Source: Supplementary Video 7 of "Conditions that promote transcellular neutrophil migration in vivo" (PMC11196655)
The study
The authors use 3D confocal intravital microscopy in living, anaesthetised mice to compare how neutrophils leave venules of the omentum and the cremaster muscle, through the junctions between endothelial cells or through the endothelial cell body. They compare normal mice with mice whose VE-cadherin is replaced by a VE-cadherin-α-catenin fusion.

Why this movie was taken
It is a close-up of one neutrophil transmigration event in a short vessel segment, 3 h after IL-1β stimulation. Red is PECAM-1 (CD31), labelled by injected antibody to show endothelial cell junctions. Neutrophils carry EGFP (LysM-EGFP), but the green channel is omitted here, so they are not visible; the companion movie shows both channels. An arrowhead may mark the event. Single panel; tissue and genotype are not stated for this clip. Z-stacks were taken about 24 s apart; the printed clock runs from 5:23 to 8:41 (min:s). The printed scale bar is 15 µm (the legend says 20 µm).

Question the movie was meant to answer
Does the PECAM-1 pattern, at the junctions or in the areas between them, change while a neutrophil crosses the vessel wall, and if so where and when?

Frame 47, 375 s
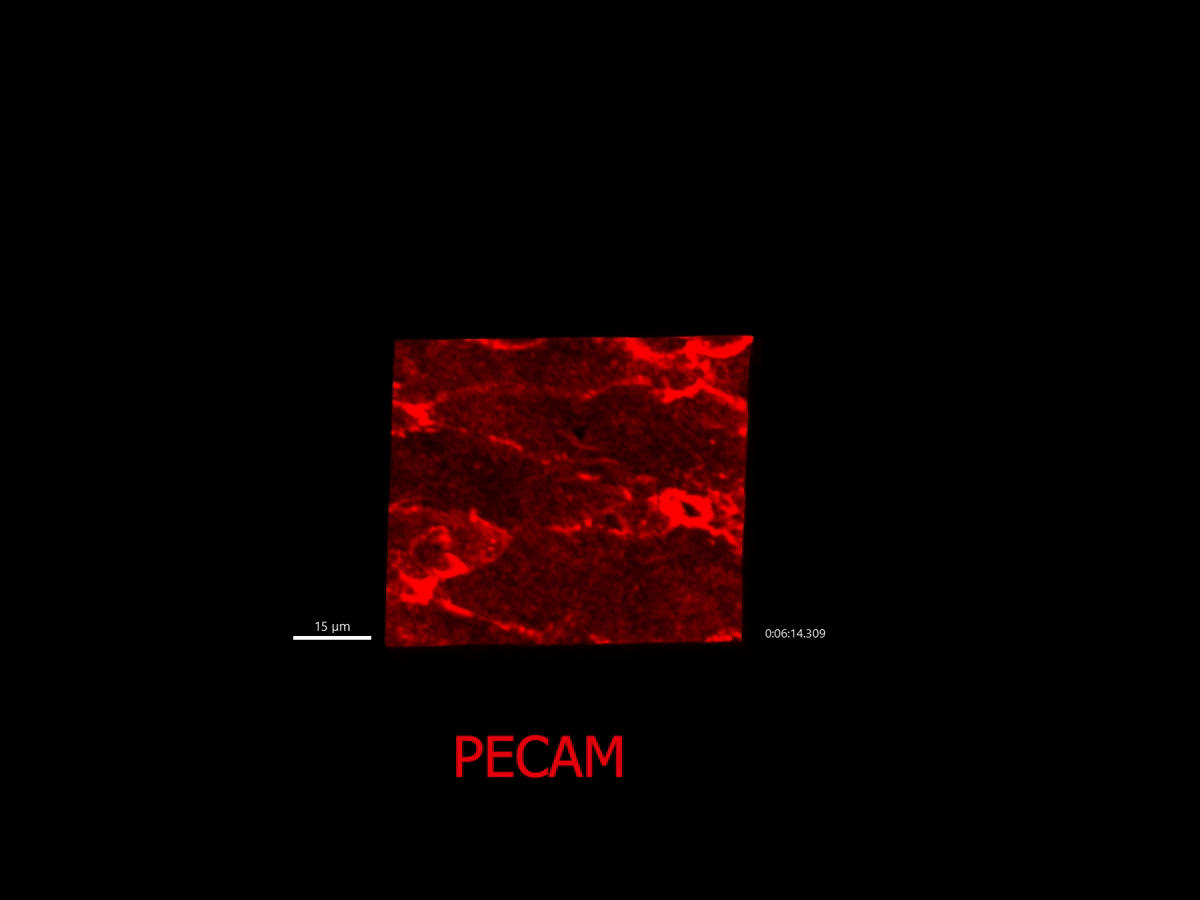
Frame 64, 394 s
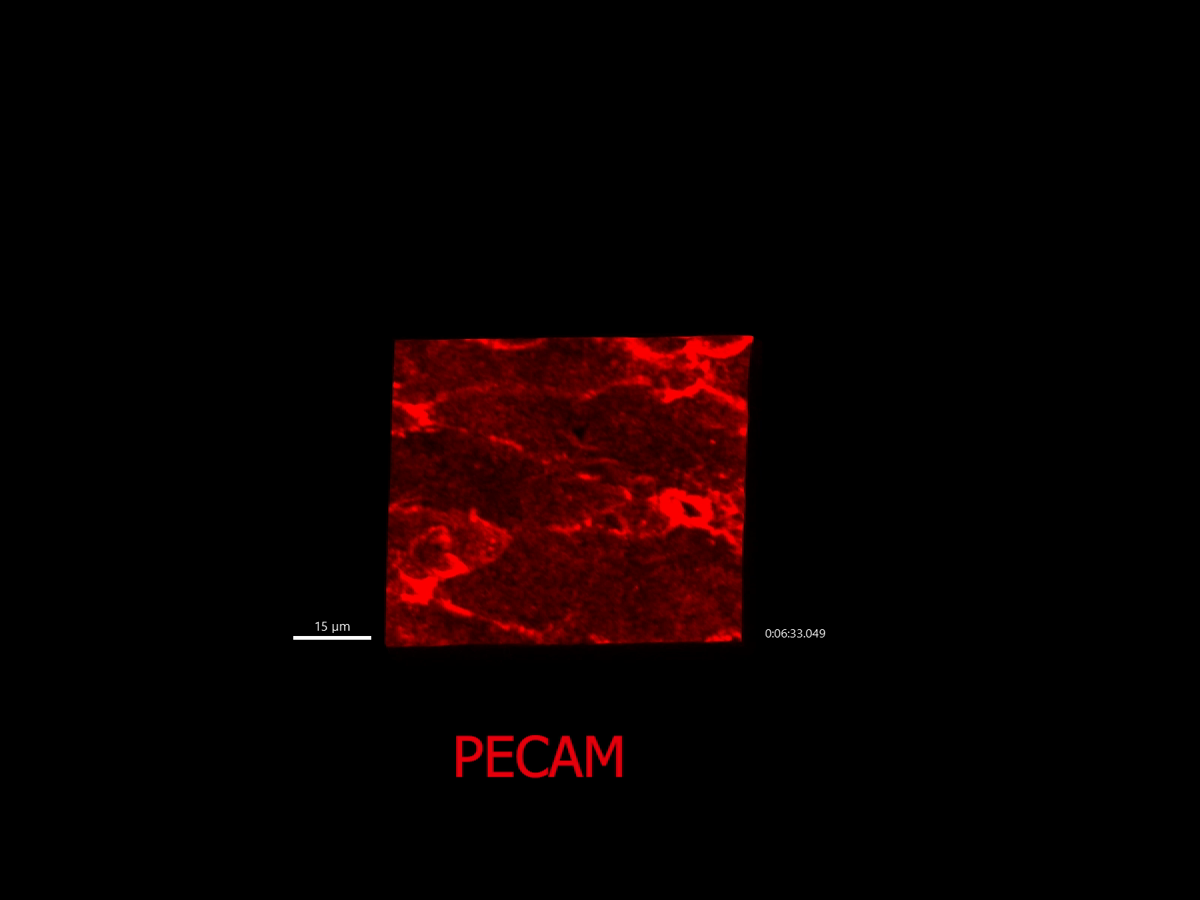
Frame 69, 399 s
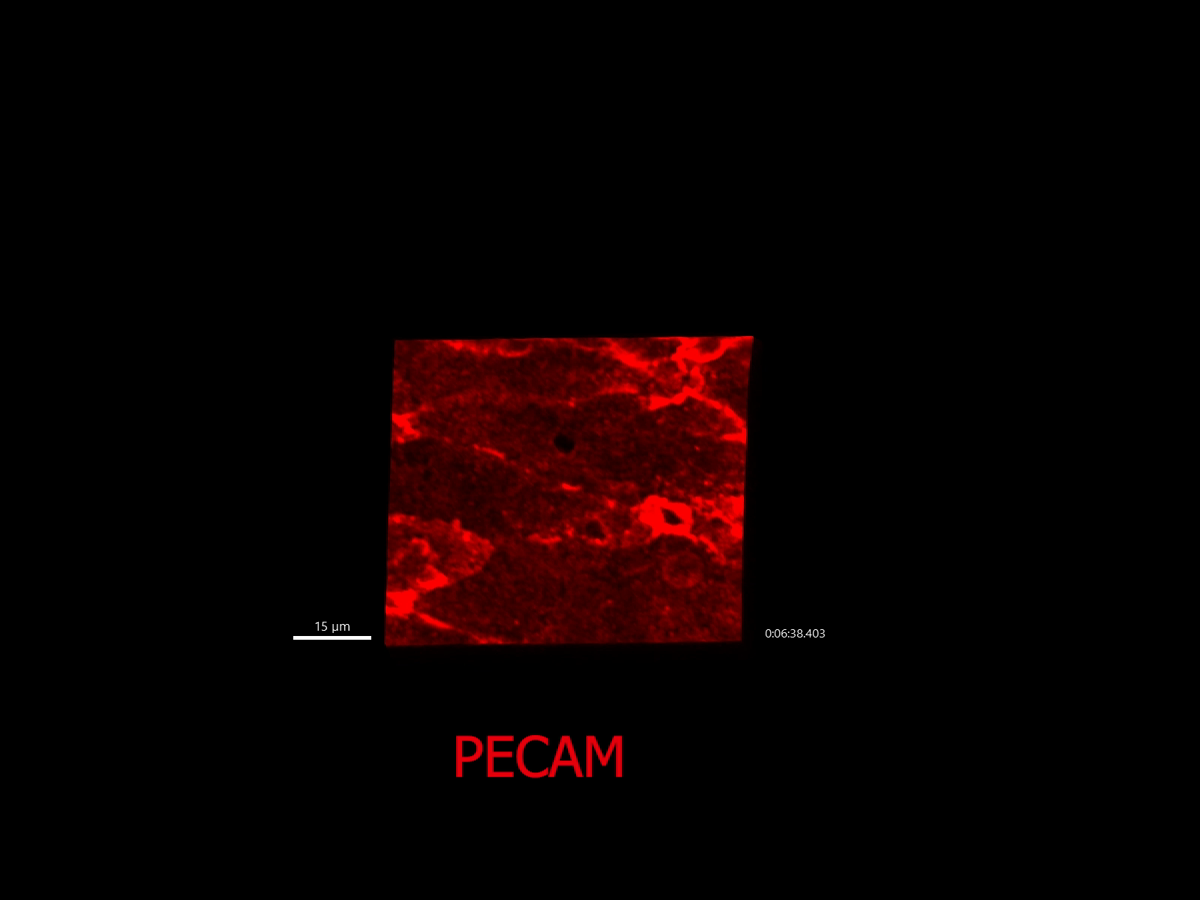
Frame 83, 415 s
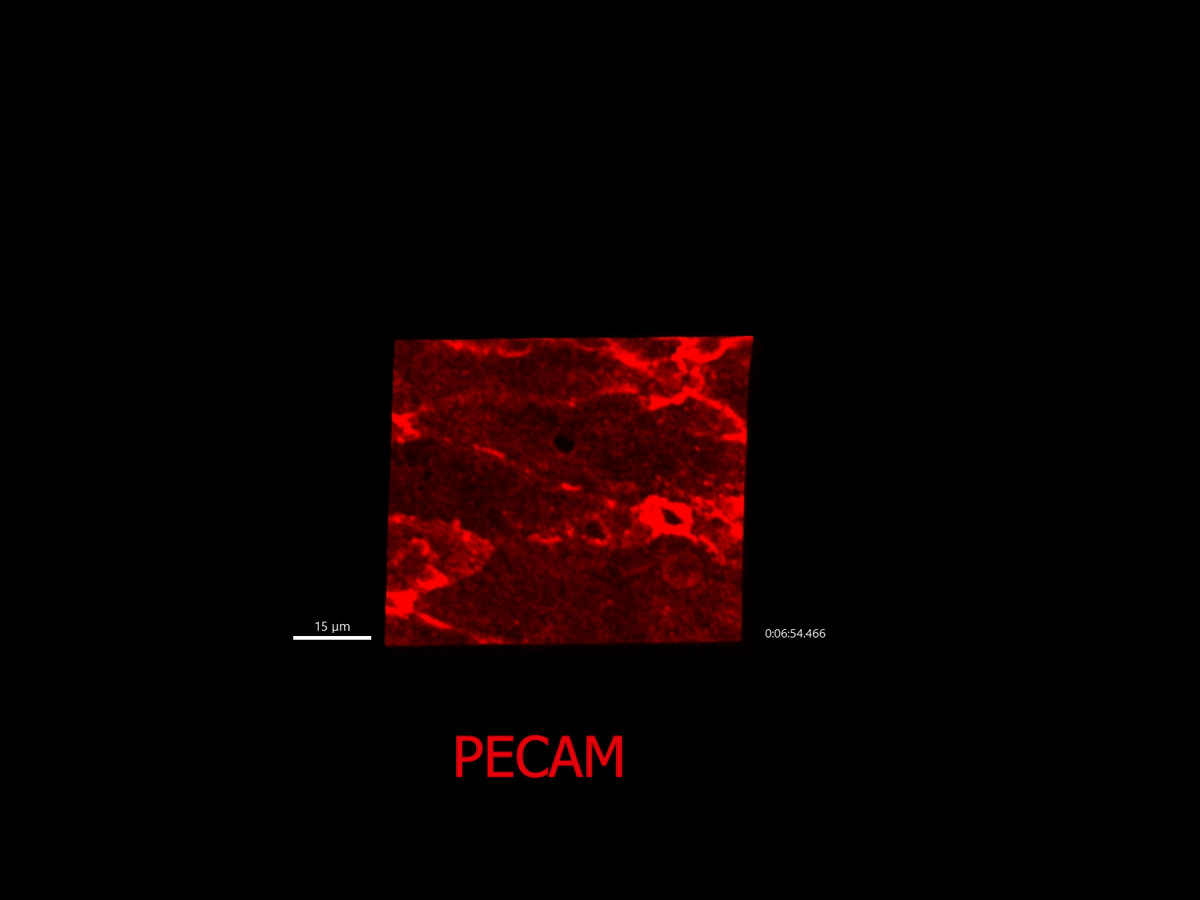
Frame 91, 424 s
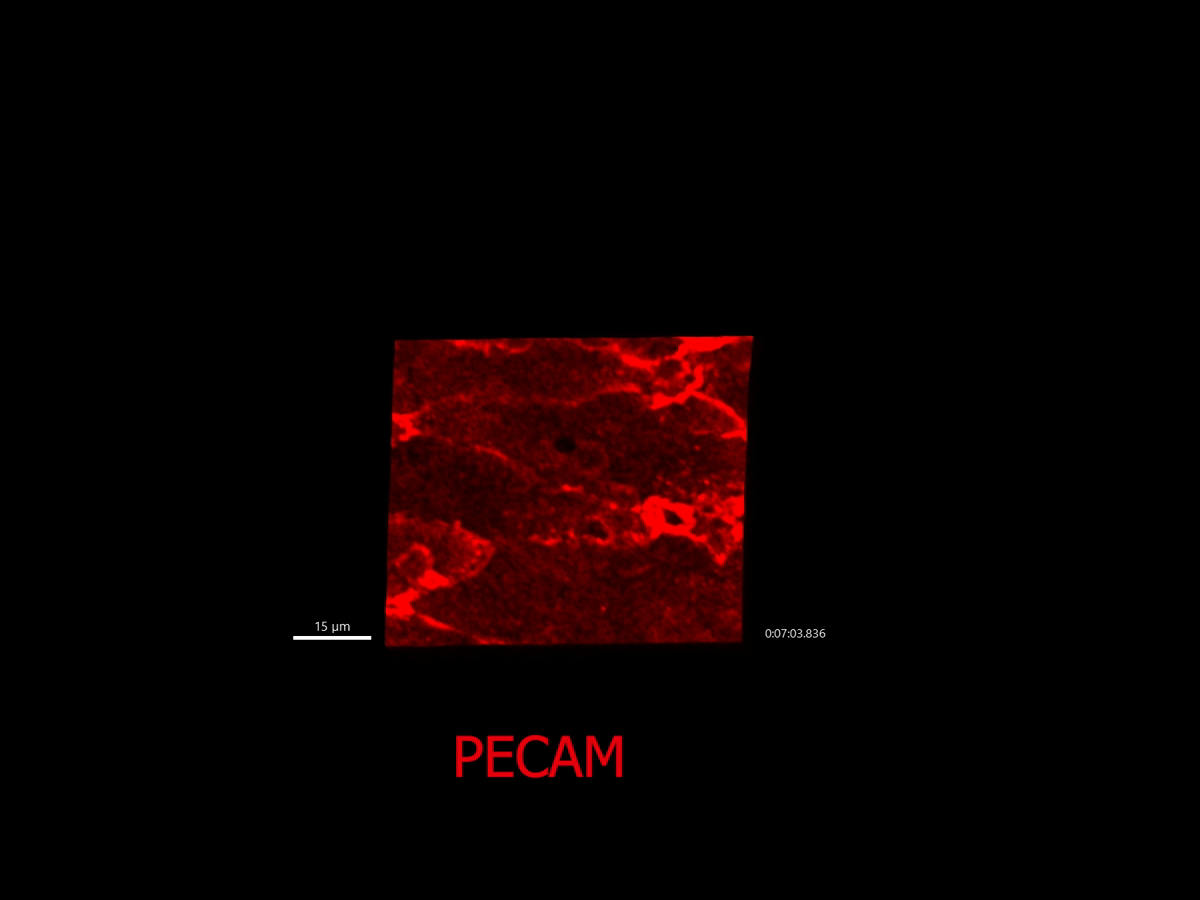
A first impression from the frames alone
One endothelial cell opens, holds and reseals a round PECAM-1-free pore without a continuous PECAM-1 rim. Fresh stacks show a roughly 2 µm triangular gap (375 s), a round gap of nearly 4 µm (399 and 424 s), a fainter 2.5 µm gap (449 s) and a filled site (474 s). No matching opening appears in the flanking borders. At its widest the gap is clearly darker than the cell body around it, so PECAM-1 is excluded there rather than just diluted. PECAM-1 is known to be recruited around transmigrating leukocytes, but here only one flank is brighter. Inference: the rim may be dilute, out of the display range, or not needed for this passage.

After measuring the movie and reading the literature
White blood cell makes a brief endothelial hole
In the one event filmed, a round gap in PECAM-1 label up to 3.4 µm wide opens in the middle of one vessel-lining cell where a white blood cell sits and is gone within about two minutes; the authors marked and printed this event, and its lack of a bright rim is only weak evidence.

What cannot be tested comes first. There is one transcellular event here, no side view and no membrane dye. A full-thickness hole is therefore inferred.

The dark disc itself is real. Video 7 contains eight independent stacks. In four of the eight, 375 to 449 s, a patch in the middle of one endothelial cell loses most of its PECAM-1: 2.3, 3.4, 3.3 and 2.5 µm across, down to 0.14 of the cell-body level. It is absent before and gone by 474 s, so it lasts about 74-125 s. A panel-wide detector finds nothing in the first two stacks and only this hole in those four. Its edge is at least 6 µm from either flanking border, and both borders stay unbroken in eight of eight stacks.

The companion clip explains it, though not perfectly. The authors' arrowhead points here. A round neutrophil sits on the hole at 399 s and a green knob remains at 449 s, at the 99th and 94th percentile of shifted sites. At 375 and 424 s green is unremarkable (73rd, 71st), with other cells crowding in. PECAM-1 is not dimmed under other neutrophils, which argues against shadowing. A PECAM-1 outline appears beside the hole and closes into a full ring at 474 s. Green inside it is not clearly higher than around it (54 against 49), so that it wraps this neutrophil is inference.

'No continuous rim' is right as description, weak as biology. Edge brightness is 1.16 and 1.15 at the first two times, then 1.02 and 1.08, against 0.98-1.01 (SD 0.06-0.08) at sham sites. Only 3 of 32 edge sectors exceed the sham 95th percentile. Adding artificial rims shows that a complete rim of +0.3 body would have raised the ratio by about 0.22. The early excess matches about +0.2. A strong rim is excluded; a faint one is not.

The outline beside a pore is not special to this route: the paracellular clip shows it too, one of one by eye. No second transcellular pore was found in the other recording, but that search was weak.

Figure 2 prints this event as transcellular, with the dark pore and later outline, and the text says junctions stay intact. Figure 3 counts such passages. Heemskerk and colleagues already reported round, size-limited pores closing behind the cell, with PECAM-1 around them in both routes. Left as new are one pore's size, duration and faint rim. Interest is low.

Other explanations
1) Deep indentation or dome with membrane intact: about 7%. For: projected view, domes known, green test supports only 2 of 4 stacks. Against: signal falls to 0.14 of body, and a green remnant stays at the pore.
2) Optical shadow, focus or display artefact: about 1%. Against: 4 stacks, stable body signal (62-69); PECAM-1 in this cell body is not dimmed under green (red at high vs low green 60-77 vs 58-69; r -0.18 to 0.41 in 8 stacks).
3) Paracellular pore at an unlabelled junction or cell tip: about 2%. Against: no border reaches it in 8 of 8 stacks; edges at least 6 µm away.
4) For the incomplete rim only, PECAM-1 truly not gathered at transcellular pores: about 10-15%. For: 29 of 32 sectors within sham range, 424 s ratio 1.02. Against: about 2 sham SD excess at 375 and 399 s, one event, blur, and an injected antibody that reads only accessible PECAM-1 (inference).

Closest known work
PMC11196655 (source; opened): the same event, printed in Figure 2. Left over: diameter, lifetime bounds and rim profile of one pore.
PMC4737874 Heemskerk 2016 (opened in passages): nearest independent paper. Same: pores in both routes, rounder when transcellular, confined in size, closing directly behind the cell; PECAM-1 around the basolateral F-actin ring and in apical protrusions in both routes; PECAM-1 used to see pores in cremaster. Differs: that PECAM-1 pattern was shown in cultured cells; here a live PECAM-1 time course in mouse with at most a faint rim.
PMC2250804 Phillipson 2008 (opened in passages): endothelial domes over neutrophils in both routes, a rival for the outline; no timed PECAM-1 pore.
PMC5031128 review (opened in passages): pores, PECAM-1-driven recycling compartment, about 10% transcellular in vivo.
PMC9672103 (opened in passages): sub-endothelial neutrophil movement; no pore passage found.
PMC3145149 could not be opened. Papers on PECAM-1 recruitment to transcellular pores recalled from memory were not found in three targeted searches, so they are untested.

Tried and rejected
Maximum-in-sector rim test: sham spread too large near bright borders. Paracellular pore as rim control: far annulus contaminated by the junction, segmentation failed in 3 of 8 stacks tried, no clear ridge on the body side, so it neither supports nor refutes; replaced by injected rims. 349 s dip as onset: not above the no-pore stack. Green inside the outline as proof that it wraps the neutrophil: came out ambiguous. Green over the pore: clear in 2 of 4 stacks. Video 3 detector: dominated by junction mesh, so its zero is weak.

